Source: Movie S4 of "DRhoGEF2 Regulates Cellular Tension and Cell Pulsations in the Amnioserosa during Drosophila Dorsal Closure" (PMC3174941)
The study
The authors reduce or raise the level of DRhoGEF2, an upstream regulator of Rho signalling, in Drosophila embryos and examine the shape, behaviour and mechanics of cells of the amnioserosa, the single layer of polygonal cells covering the dorsal region of the embryo before dorsal closure.

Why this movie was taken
It is the wild-type control for matching movies of DRhoGEF2 maternal mutants and of embryos overexpressing DRhoGEF2. The embryo carries UbiCadh-GFP (DE-Cadherin-GFP, expressed ubiquitously, marking cell outlines at adherens junctions; shown in greyscale) and the amnioserosa driver c381Gal4, with no UAS-DRhoGEF2 transgene. It is a single-panel, live confocal time-lapse covering germ-band retraction and the beginning of dorsal closure. Frames are 10 min apart, for 300 min in total, with the time printed at top left. The paper's images are generally projections of Z-sections; this is not stated for this movie specifically. Embryo orientation and scale are not stated.

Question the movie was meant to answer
How do the amnioserosa, its cells and the surrounding tissue look and change over this period in a wild-type embryo?

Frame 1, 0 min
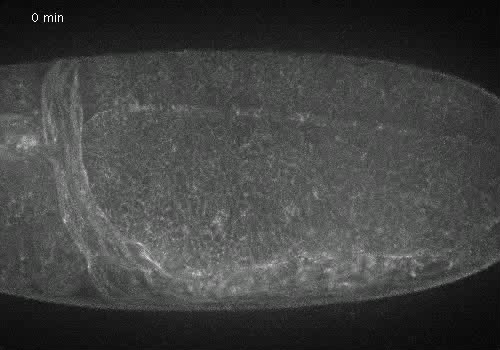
The amnioserosa is still in its folded, stretched configuration around an extended germ band, before retraction has visibly opened it out. It is a single squamous epithelium, joined to the epidermis by adherens junctions, which DE-Cadherin-GFP marks. In wild-type embryos, germ-band extension carries the posterior trunk over the dorsal side toward the head, and the amnioserosa cells become extremely elongated around it. During retraction the trunk returns posteriorly while these cells shorten toward polygonal shapes and the sheet spreads over the dorsal yolk. In dorsal closure they then contract apically, helping draw the lateral epidermis together. Rho signalling promotes actomyosin contractility, and DRhoGEF2 acts upstream of it; this control embryo, with the driver but no transgene, sets the baseline for losing or raising that input.

Here the probable amnioserosa forms a narrow transverse band between the head and the rounded germ-band tip. Closely packed, nearly parallel DE-Cadherin lines run along it, as expected of highly elongated cells, and one arm curves back along the germ-band flank. The broad region behind the band is probably germ band, whose small cells give a fine, poorly resolved texture, rather than exposed amnioserosa. A fainter line runs lengthwise through it with the same texture on both sides, so it is probably the germ band's midline, and the other flank lies out of view. One frame cannot show whether retraction has begun.

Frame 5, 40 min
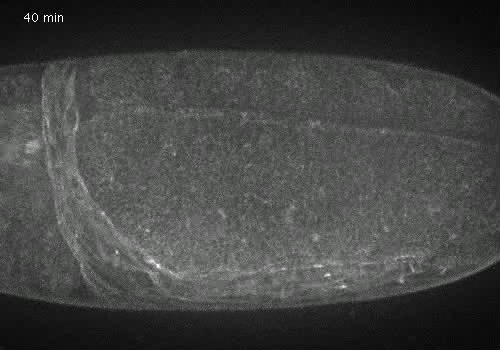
The germ band remains extended over these 40 minutes, and there is no convincing sign of retraction. Its rounded tip still lies beside the head; if anything, its border with the amnioserosa sits slightly closer to the head, whereas retraction would carry it posteriorly. The amnioserosa cells correspondingly keep their long, nearly parallel DE-Cadherin outlines, with no shortening toward polygons or spreading of the sheet. In other work, fully elongated amnioserosa cells lack junctional myosin and are kept aligned by the confining germ band (PMC11234378), which fits this stable arrangement.

The clearest difference is local: where the amnioserosa bends around the germ-band corner, the jagged border at the start is now a smoother arc, continuing along the flank as a sharper line. Tension along this boundary could straighten it, as could small cell rearrangements or a shift in focus. The image at 30 min is almost certainly a repeat of the first one, so it does not show the tissue returning to its starting state. The brighter DE-Cadherin-GFP points could be junctional clusters or vesicles, but cannot be distinguished here. This stretched configuration is the wild-type baseline before retraction.

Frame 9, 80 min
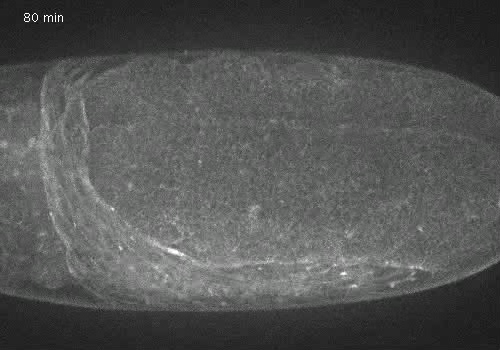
Retraction is probably beginning: the germ-band tip is pulling away from the head and the amnioserosa is widening into the space. The head-side border barely moves along most of its length while the tip-side border shifts posteriorly, mainly after 60 min, so the band broadens rather than drifting. A bright DE-Cadherin stretch on the germ-band boundary also travels posteriorly and inward, tracking the tissue's movement.

Within the band, the long junctions are spreading apart and bowing, so the cells are probably gaining width while remaining strongly elongated; polygons have not formed. In wild-type embryos, amnioserosa shortening along the cells' long axes is thought to help pull the germ band back, alongside forces within the germ band itself, but these outlines cannot separate pulling from passive stretching.

A second arm now curves around the opposite germ-band shoulder, although slight rolling may help reveal it.

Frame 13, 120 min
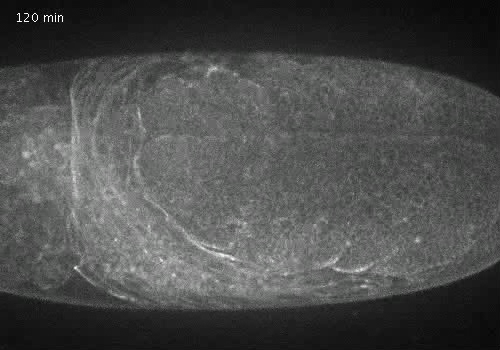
Germ-band retraction is now clearly under way: the tip moves posteriorly in every interval, and the amnioserosa broadens by roughly half. The head-side border also shifts posteriorly, but less than the tip, so some of the tip's displacement is shared tissue movement and the rest is real opening of the band. This border straightens and sharpens, and a pointed corner develops where the head probably meets the lateral trunk, consistent with tension along the amnioserosa margin.

Beside the tip, the amnioserosa cells still have long, curved DE-Cadherin outlines that are farther apart, so widening precedes any visible conversion to polygons. Around the corner the sheet is broad and speckled, with cell outlines too poorly resolved to judge shape.

The germ band is reshaping too. Its flanks become scalloped, with arcs running inward on the better-seen side by 120 min. These are probably early segmental furrows, although local buckling during retraction could look similar. The midline drifts sideways slightly, so modest rolling may help expose the far flank.

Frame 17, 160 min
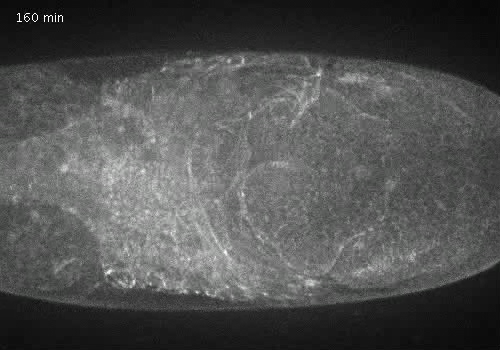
Germ-band retraction speeds up: the tip moves steadily toward the posterior, with its longest steps after 140 min, and the amnioserosa spreads into the vacated space. Long DE-Cadherin lines fade from much of the sheet, leaving a speckled texture. The cells are probably shortening and widening, but their outlines are mostly too poorly resolved to confirm polygons. Long arcs persist ahead of the tip, so some cells there probably stay stretched.

The straight head-side line fades, first at one end from about 130 min and almost entirely by 150 min, but its two ends persist as corners where the head meets the lateral epidermis, still in line with where it ran. It therefore probably still marks the anterior amnioserosa margin, now too faint to see between them. A dim wedge runs forward from it between two darker head lobes, perhaps yolk showing through there, as seen between the brain halves of a related fly (PMC9574642).

Along one lateral margin, the edge changes from smooth to beaded, probably where individual cells attach, and at its anterior end the beads join into a few closed outlines by 160 min. A second arc separates from the tip boundary, possibly where amnioserosa overlaps the germ band; in other work it folds over the germ-band tip as a 'dorsal bridge' (PMC9574642). A curved furrow now sets off the rounded terminal region, supporting segmental reshaping. The midline shifts sideways, so rolling continues.

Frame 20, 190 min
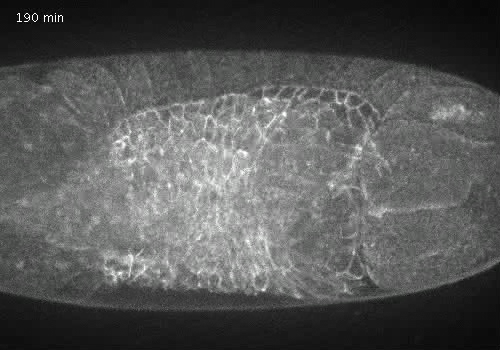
Germ-band retraction keeps accelerating, with the tip's steps growing by about half by 190 min, and the amnioserosa now spans a broad dorsal field. Polygonal amnioserosa cells can finally be identified: DE-Cadherin closes into small outlines at the anterior ends of both lateral margins by 170 min, then into a row along one margin by 180 min that is nearly continuous by 190 min, with large, clear polygons at the germ-band corner. This supports the inferred shortening and widening, although rolling has brought this margin into view, so some cells may have rounded up earlier. Shape change is uneven: long, curved junctions persist toward the opposite flank, beside the part of the sheet next to the retracting tip.

Junctions of individual cells meet the epidermal boundary, supporting the attachment interpretation of the beads. The rounded tip flattens into a transverse border, perhaps as tissue forces balance across it, while a sharper midline and lateral epidermal furrows reveal the segmented trunk. An elongated, DE-Cadherin-rich patch on one side of the posterior trunk is probably an organ primordium, since it keeps its place in the epidermis as it moves. The central sheet remains too poorly resolved to judge cell shapes, and apical contraction is not evident.

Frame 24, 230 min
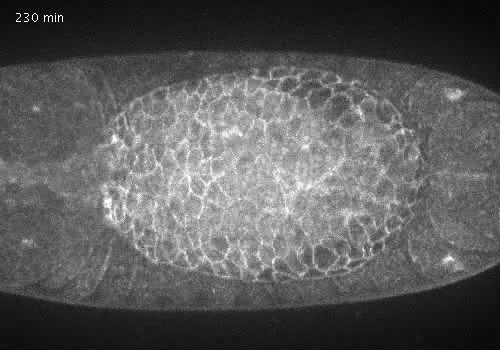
Germ-band retraction finishes: the germ band's posterior advance slows progressively after 190 min and stops by about 220 min, leaving the amnioserosa as an oval sheet over the dorsal yolk. DE-Cadherin outlines polygons across much of the anterior and middle sheet by 200 min, earlier than at its posterior end. There, long junctions still run toward the posterior margin at 200 min, and clearly elongated cells fanned around the opposite corner persist to 210 min before becoming polygons by 220 min, so rounding up follows the local end of stretching. Rolling to a nearly symmetrical dorsal view helps reveal both flanks, but some central outlines stay patchy.

The transverse tip border becomes a curved posterior margin, and the darker zone beside it shrinks. That zone was probably amnioserosa overlying the germ band, the 'dorsal bridge' known from other work (PMC9574642), instead of bright yolk. The two head-side corners converge, narrowing the anterior opening, which suggests the dorsal head epidermis is drawing together. The elongated DE-Cadherin-rich patch in the posterior trunk compacts to a spot, and rolling reveals its partner; the pair are probably spiracle primordia, whose cells would crowd their junctions together as they invaginate.

The lateral margins remain far apart and scalloped, so dorsal closure is not yet evident.

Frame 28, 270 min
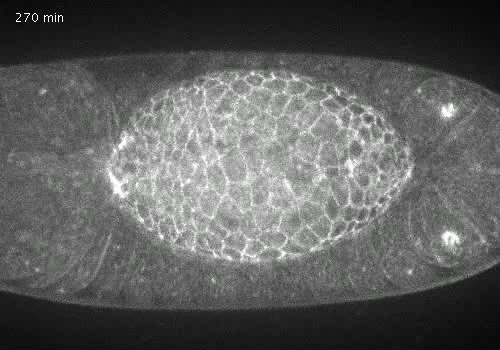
Dorsal closure is now beginning: the lateral epidermal margins converge from the start of this interval at a slow, fairly even pace, narrowing the exposed amnioserosa by about a tenth as viewed, or about 14% allowing for the curved flanks, while shortening it less. In other work, too, closure has a slow phase before a fast one (PMC4656187). The oval becomes lens-shaped as its blunt posterior end tapers to a corner by 260 min. DE-Cadherin concentrates at the anterior corner, where the margins meet. The scalloped posterior flanks smooth into arcs, consistent with tension along the epidermal edge; in other work an actomyosin cable there acts with amnioserosa contraction, but neither is marked here.

Polygons now resolve across most of the sheet, including its centre. Cells near the posterior corner become smaller and more tightly packed, probably through apical contraction; they remain smaller than central cells after an approximate allowance for surface tilt. Cells near the anterior corner are also small, but were so by 250 min and do not clearly shrink. Frames 10 min apart cannot resolve the apical pulses known in these cells, which have periods of 1.5–6 min (PMC4656187).

The paired posterior spots brighten and move closer together, supporting spiracle identity and suggesting that the surrounding epidermis is moving dorsally too.

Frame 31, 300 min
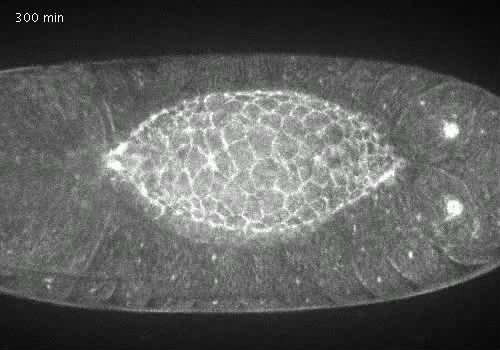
Dorsal closure accelerates: the lateral epidermal margins converge farther in each successive interval, narrowing the amnioserosa by about a quarter, or about 30% allowing for surface curvature, while it shortens only a few percent. Closure so far therefore depends mainly on the flanks moving together, with little shortening from zippering at the corners. Both corners sharpen, and DE-Cadherin stays concentrated at the anterior one. One posterior margin becomes a straight, DE-Cadherin-rich line by 300 min, consistent with cable tension or with junctions crowding together.

Cell sizes stay uneven. Cells near the posterior corner have roughly half the apical area of central cells, and those along the margins and at the anterior end are also small, while central cells remain large polygons. Contraction may therefore be stronger at the edges than in the centre, but the anterior cells were already small when closure began, so size alone does not give an order of contraction. A hazy rim outside one lateral margin may be amnioserosa tucking beneath epidermis, although out-of-focus yolk could look similar.

The spiracle primordia approach each other by about 40%, and the lateral epidermis shows faint dorsoventral striations, suggesting stretching of the surrounding tissue toward the midline; in other work these cells elongate toward the amnioserosa and may actively counteract its pull (PMC9148979). In this wild-type control, rounding up during retraction thus precedes clear, accelerating closure; the sheet is still open when the movie ends.

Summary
The amnioserosa is a single epithelial sheet, coupled through DE-Cadherin junctions to the epidermis, whose cell shapes change with germ-band retraction and then dorsal closure. From 0 to about 60 min the germ band stays extended and the amnioserosa is a narrow band of highly elongated cells beside the head. Retraction probably begins between 60 and 80 min, is clear by 120 min, accelerates to its fastest at 180–190 min, then slows and stops by about 220 min. The sheet spreads into the vacated space and its cells appear to shorten and widen; the first closed outlines appear at the anterior ends of the lateral margins at 160–170 min, a clear row of polygons at 180–190 min, polygons across the anterior and middle sheet by 200 min, and the last clearly elongated cells, beside the posterior margin, become polygons by 220 min as retraction ends. Meanwhile the trunk becomes visibly segmented. From about 230 min the lateral epidermis converges slowly and evenly, then accelerates after 270 min: between 230 and 300 min the exposed sheet loses about a third of its width (about 40% allowing for curvature) but under a tenth of its length, and cells near the posterior corner become small and crowded. The sheet is still open at 300 min. Known actomyosin forces probably drive these changes, but they were not visualised.

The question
The movie answers the question clearly for the tissue and partly for the cells. In this wild-type embryo, the amnioserosa goes from a narrow band (0, 80 min) to a spreading sheet (160 min), an oval of polygonal cells (230 min), then a narrowing lens with DE-Cadherin-rich corners (300 min). The surrounding germ band retracts fully, becomes segmented, and the lateral epidermis then converges. The sheet remains continuous, with no visible tearing or detachment. Individual shape changes are less certain: central outlines are mostly unresolved from about 120 to 190 min, and near the posterior end for longer; the embryo rolls, the 30-min image almost certainly repeats the first, and 10-min intervals miss apical pulses. One control embryo, without force or Rho readouts, cannot show what DRhoGEF2 does.

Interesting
First, cells near the posterior corner have roughly half the apical area of central cells by 300 min, even after an approximate allowance for surface curvature, and were larger at 250 min. Cells at the anterior end are also small but were so by 250 min. Contraction may therefore be early or strong at the posterior end. I am moderately confident, because outlines were grouped by region and not tracked cell by cell. Tracking curvature-corrected apical areas together with myosin would test this.

Second, the probable posterior spiracle primordia more than halve their separation between 230 and 300 min, proportionally more than the amnioserosa narrows, and this holds after allowing for curvature (about 57% against 40%). The posterior epidermis may therefore move dorsally partly under its own forces rather than only being pulled, although the sheet also tapers toward that end. The approach is clear; the cause is a guess. Laser-ablating the amnioserosa or its posterior margin, while tracking the primordia with a spiracle marker, would separate these possibilities.

Third, one posterior margin becomes straight and DE-Cadherin-rich by 300 min, while the opposite margin remains more beaded. Tension or junction crowding may develop unequally on the two flanks, but residual tilt could produce the same difference, so confidence is low. Imaging myosin with DE-Cadherin and comparing recoil after cutting each margin, in several embryos, would test it.

